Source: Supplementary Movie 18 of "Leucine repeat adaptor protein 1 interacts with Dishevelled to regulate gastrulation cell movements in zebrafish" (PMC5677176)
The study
The authors use zebrafish embryos to test how Lurap1, the Wnt/PCP scaffold protein Dishevelled and the kinase JNK relate to cell shape, protrusions and movement during convergence and extension.

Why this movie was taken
It belongs to a set of live recordings of single labelled cells transplanted at sphere stage into unlabelled hosts given the same treatment, and filmed in the notochord at about 90% epiboly. From the movie order, this one is most likely a cell overexpressing Xdd1 (Dishevelled lacking its PDZ domain) together with a low dose of dominant-negative JNK (dnJNK); its own description was not available, so an Xdsh (full-length Dishevelled) plus dnJNK cell cannot be excluded. Green: cell membrane (mGFP). Red: nucleus (Histone2B-RFP). Single panel; anterior should be at the top, so left-right is mediolateral. The methods give a frame every 15 or 30 s for 15 or 30 min; which applies here is not stated. No clock or scale bar.

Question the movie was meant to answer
What shape and orientation does the cell have under this combined treatment, and what protrusions does it form, where and in which directions?

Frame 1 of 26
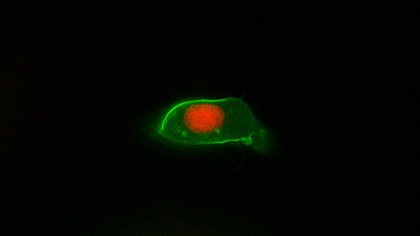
This is a single donor cell in the prospective notochord, its outline marked by mGFP and its chromatin by Histone2B-RFP, wedged among unlabelled host neighbours that received the same treatment. In normal gastrulae, Wnt/PCP signalling through Dishevelled helps axial mesoderm cells elongate mediolaterally and bias their protrusions to their medial and lateral ends, so that they pull between one another, narrowing and lengthening the axis. The cell here probably carries Xdd1 plus low-dose dnJNK. In Xenopus, Xdd1 activates JNK more strongly than full-length Dishevelled does, and dnJNK restores explant elongation (PMC4577825), so the test is whether damping JNK gives the cell back its elongated shape and protrusion bias.

At the start, the cell is clearly elongated, roughly twice as long as wide, and lies close to the mediolateral axis with a slight tilt. Its smooth, compact nucleus indicates interphase. The two ends differ: one tapers, while the other is broad, with small spikes at its anterior corner, a knot of membrane at its posterior corner and a faint lobe beyond, probably a protrusion partly out of the focal plane. A fine, filopodium-like thread runs posteriorly, off the mediolateral axis. Round mGFP-positive bodies near the nucleus are probably endocytic vesicles. One frame cannot show which protrusions are extending.

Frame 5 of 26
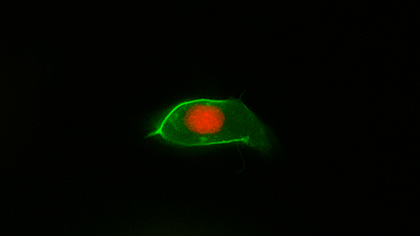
The cell extends a new protrusion from its tapered end, roughly along the mediolateral axis. A small membrane-rich point appears there first, then lengthens frame by frame into a tapering spike about a third of the nucleus's length. The nucleus and cell body stay put, so the end is advancing without whole-cell translocation. Actin polymerisation probably drives this, perhaps pushing the tip between host neighbours; because faint mGFP signal already lay beyond this end, some of the spike may have risen into focus.

Protrusive activity is not confined to that axis. The anterior corner of the broad end lengthens a thin filopodium, while the posterior thread persists, bends and hooks at its tip, suggesting a flexible probe rather than a firmly pulling attachment. The broad end keeps its diffuse lobe, and the membrane knot there becomes smaller. Mediolateral elongation therefore persists alongside fine off-axis protrusions. Without a matched control, neither feature can be assigned to Xdd1 or dnJNK.

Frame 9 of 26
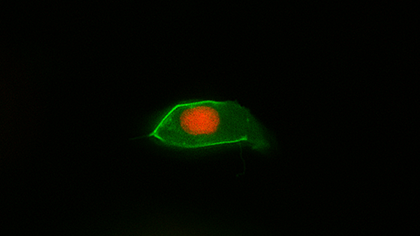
The cell now shifts its tapered end outward along the mediolateral axis. The spike thins into a straight filopodium that is longest at frame 7, more than twice the earlier spike and over four-fifths of a nuclear length; it then almost vanishes and returns shorter and tilted slightly posteriorly, so it is probably swinging through the focal plane as well as changing length. Behind it, the cell's tip moves outward and sharpens, and the nucleus shifts by nearly the same distance, with the anterior corner of the broad end drawn partway along. The posterior corner moves less, and the base of the posterior thread and the lobe's far margin barely move, which argues against uniform drift: the cell body advances while its posterior broad end lags. Adhesion at the filopodium with actomyosin tension could pull the body forward, but squeezing by unlabelled neighbours could do the same.

The curved anterior border straightens into two segments meeting at an angle, probably as tension or a host-cell contact reshapes it. The anterior filopodium persists at first, then fades to a stub, having retracted or left focus, and that corner becomes ragged. The posterior thread remains, still hooked, so off-axis protrusion is reduced but not lost.

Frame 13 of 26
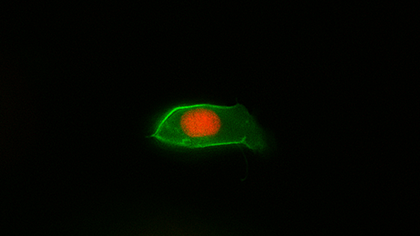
The cell stops advancing at its tapered end and becomes more active at its broad end. The mediolateral filopodium dims and shortens to a stub while the cell's tip holds its position. It has probably retracted, although some of its length may have left the focal plane. The forward pull suggested earlier was therefore not sustained.

At the broad end, the lobe's margin ruffles into small, short-lived points. The posterior border extends past its corner into the lobe as a forked membrane edge, so the lobe is continuous with the cell and is probably a broad, lamella-like protrusion. A fine anterior filopodium reappears, and the posterior thread fades, then returns as a smoother hooked arc, which fits focus changes better than regrowth. The nucleus and anterior border shift slightly posteriorly, with little change in elongation.

Inside, mGFP-positive membranes appear branched, then irregular near the posterior cortex, so some are probably tubular endosomes rather than simple round vesicles. The cell thus stays mediolaterally elongated while still protruding off-axis.

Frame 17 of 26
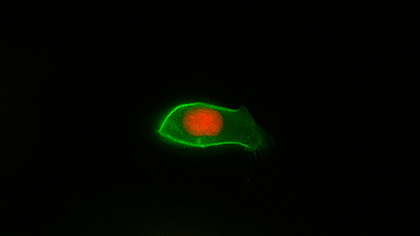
The cell withdraws its tapered end and shifts toward its broad end, so net movement along the mediolateral axis now opposes the earlier advance. The tip steadily retreats and its remaining filopodium shrinks to a nub. The nucleus moves by about three-quarters as much as the tip, and the anterior corner of the broad end and the posterior thread, tip included, shift by similar amounts or slightly more. Most of this is therefore bodily displacement, by migration or tissue drift, rather than local retraction of one end. The faint lobe's far margin does not advance with it, so the broad end probably also deforms. The thread moving as a unit supports a loosely held probe.

Protrusion concentrates at the broad end's posterior corner, where the forked membrane resolves into a smooth, curved border and new short filopodia point posteriorly beside the thread. The anterior filopodium is lost, leaving a pointed corner, and both long borders become concave there, probably through cortical tension or neighbour contact.

The mGFP-positive membranes now sit between the posterior cortex and a flattened edge of the interphase nucleus, perhaps a perinuclear endosome or Golgi cluster. Mediolateral elongation persists despite these posteriorly directed protrusions.

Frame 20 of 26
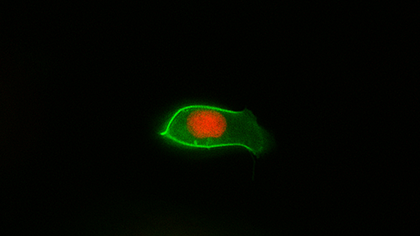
The cell keeps drawing its tapered end toward its broad end, and now leaves a short membrane-rich spike at the tip. The shoulder pulls back abruptly from frame 17 to 18 and continues to frame 20, while the spike's own tip moves only a little, so the spike is probably a tether or retraction fibre, held by contact with host neighbours, rather than renewed outward protrusion. The nucleus shifts less than half as far as the shoulder, so tissue drift can explain only part of the withdrawal; the rest is local retraction of this end, probably by cortical contraction, although pushing by neighbours could also contribute.

The broad end's posterior corner advances posteriorly into a pointed lobe, while the short filopodia beside the thread briefly lengthen, then disappear, perhaps absorbed as the lobe spreads. The posterior thread loses its hook and straightens, which tension or a focus change could explain.

The mGFP-positive membranes rearrange from scattered puncta to a granular band, then to a stub on the posterior cortex. This turnover favours mobile endosomes or membrane folds over the stable perinuclear cluster suggested earlier. Mediolateral elongation persists.

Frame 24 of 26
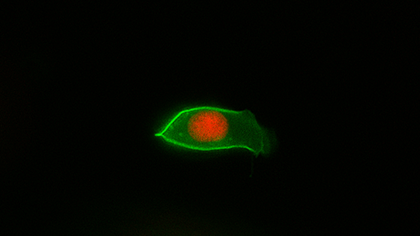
The cell reverses again and re-extends its tapered end along the mediolateral axis, in two steps. The spike first lengthens outward while its base stays put; the cell's tip then moves out into it, leaving a shorter spike, and the advance stalls. The nucleus does not follow, and even shifts slightly the other way, so this is local extension rather than tissue drift. The spike therefore looks less like a passive retraction fibre than I suggested: it probably extends by actin assembly and grips host neighbours. The anterior border beside it pulls into a straight segment, as expected under tension, although neighbours could also shape it.

At the broad end, the posterior corner briefly forks into short spikes, then a sharp membrane edge appears in front of the faint lobe, perhaps a fold or ruffle. A small filopodium grows anteriorly from the other corner through frames 21–23, then disappears, so off-axis probing there is renewed but short-lived. The posterior thread shortens slightly and hooks again.

The flattened posterior edge of the nucleus becomes rounder as the nearby mGFP-positive membranes disperse; the change is too small to show that those membranes were indenting it. Mediolateral elongation persists, with protrusions at both ends.

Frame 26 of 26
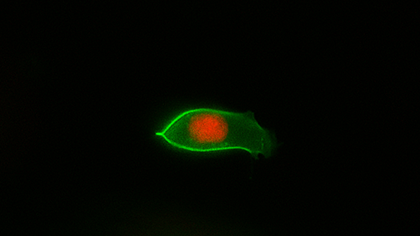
The cell ends the recording with its broad end most active, while the tapered end makes no further advance: its spike persists but its base slips back slightly. The straight anterior border beside it relaxes into a curve as the nucleus and both long borders shift posteriorly, so the proposed tension was brief, or neighbours have shifted.

At the broad end, the faint lobe resolves as a lamella continuous with the cell, with a fine filopodium reaching outward near the mediolateral axis. The nuclear edge and nearby anterior border blur, so a focal change probably reveals some of this. The sharp membrane edge breaks into puncta, favouring a transient fold or ruffle. A rounded notch opens beside the posterior corner, perhaps where membrane stays attached on either side or wraps a neighbour. The anterior corner regains small points, while the posterior thread fades.

Overall, the cell stays mediolaterally elongated, with protrusions at both ends and off-axis, but no sustained advance. In this study's companion films, the Xdd1-only cell is about as long as wide and bristles with filopodia, the Xdsh-only cell is intermediate, and the wild-type cell is slightly longer and narrower than this one. The shape therefore fits dnJNK restoring elongation, but one cell per condition cannot establish rescue.

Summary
Axial mesoderm cells normally use Dishevelled-dependent PCP signalling to elongate mediolaterally and pull between neighbours, which narrows and lengthens the axis. In Xenopus, Xdd1 disrupts this by overactivating JNK, and dnJNK restores explant elongation (PMC4577825). This single notochord cell, probably expressing Xdd1 plus low-dose dnJNK, stays elongated throughout, with an interphase nucleus. Its two mediolateral ends behave differently. The tapered end cycles: a spike appears by frame 5 and becomes a filopodium, longest at frame 7, as the tip and nucleus shift outward together (frame 9). The filopodium shortens around frame 13, the tip withdraws through frame 20, with an abrupt step at frame 18, and it partly re-extends by frame 24 without the nucleus. The broad end carries a lamella-like lobe and short-lived spikes. Its posterior corner extends from about frame 13 to 20, and a notch opens beside it by frame 26. A fine posterior thread is recurrently visible, with fading probably caused by focus. The nucleus drifts posteriorly by over a quarter of its length, perhaps with the tissue, so the cell shows no sustained mediolateral migration. The interval was not stated: 26 frames last about 6 or 12.5 minutes at 15 or 30 s per frame, if none were omitted.

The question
The movie answers this partly. The cell is 2.2 to 2.4 times as long as wide and lies within about 6° of the mediolateral axis (frames 1, 9, 17, 26). It forms a spike or filopodium at the tapered end, directed roughly mediolaterally (frames 7, 9, 20, 26), and a lamella at the broad end (clearest in frame 26). Off-axis, it forms small anterior points or filopodia (frames 1–8, 10–14, 21–23), short posterior spikes (frames 16–19) and the long posterior thread (frames 1–24, faint by 26). Protrusions therefore occur at both ends but point in several directions. In the same study's films, an Xdd1-only cell has a ratio near 1.1, with many filopodia on several sides; an Xdsh-only cell is about 1.6 and a wild-type cell 2.4 to 3.1, with mainly mediolateral filopodia. The shape here is much nearer wild type, as expected if dnJNK counters Xdd1, while some off-axis protrusion remains. The uncertain treatment, the single focal plane and one measured cell per condition prevent a firm claim of rescue.

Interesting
1. The thin posterior thread lasts through most of the recording while its tip bends and hooks, and it moves with its base (frames 9, 17, 20). It could be a sensory or signalling filopodium, or a loosely held retraction fibre. Persistence: fairly sure; function: unknown. Label actin and host membranes, and cut it with a laser.

2. The tapered end advances, retreats and re-extends with changing coupling to the nucleus: the nucleus nearly matches the first advance, follows less than half of the retreat at frames 17–20, and moves slightly the other way during re-extension. Early movement could be whole-body shift and later movement local contraction and protrusion; pushing by neighbours or competition between ends for adhesion are alternatives. Tip reversal: confident; cause: low confidence. Image myosin and actin with labelled hosts over longer periods, then ablate one end.

3. mGFP-positive membranes rearrange within a few frames beside the posterior side of the nucleus, from branched shapes (frame 11) to puncta, a granular band and a cortical stub (frames 18–20). They may be recycling endosomes or folds of the cell membrane; the nuclear edge beside them is slightly flattened, but too little to claim indentation. Rearrangement: moderately sure, since focus could contribute; identity: unknown. Image z-stacks with Rab5, Rab11, Golgi and centrosome markers.

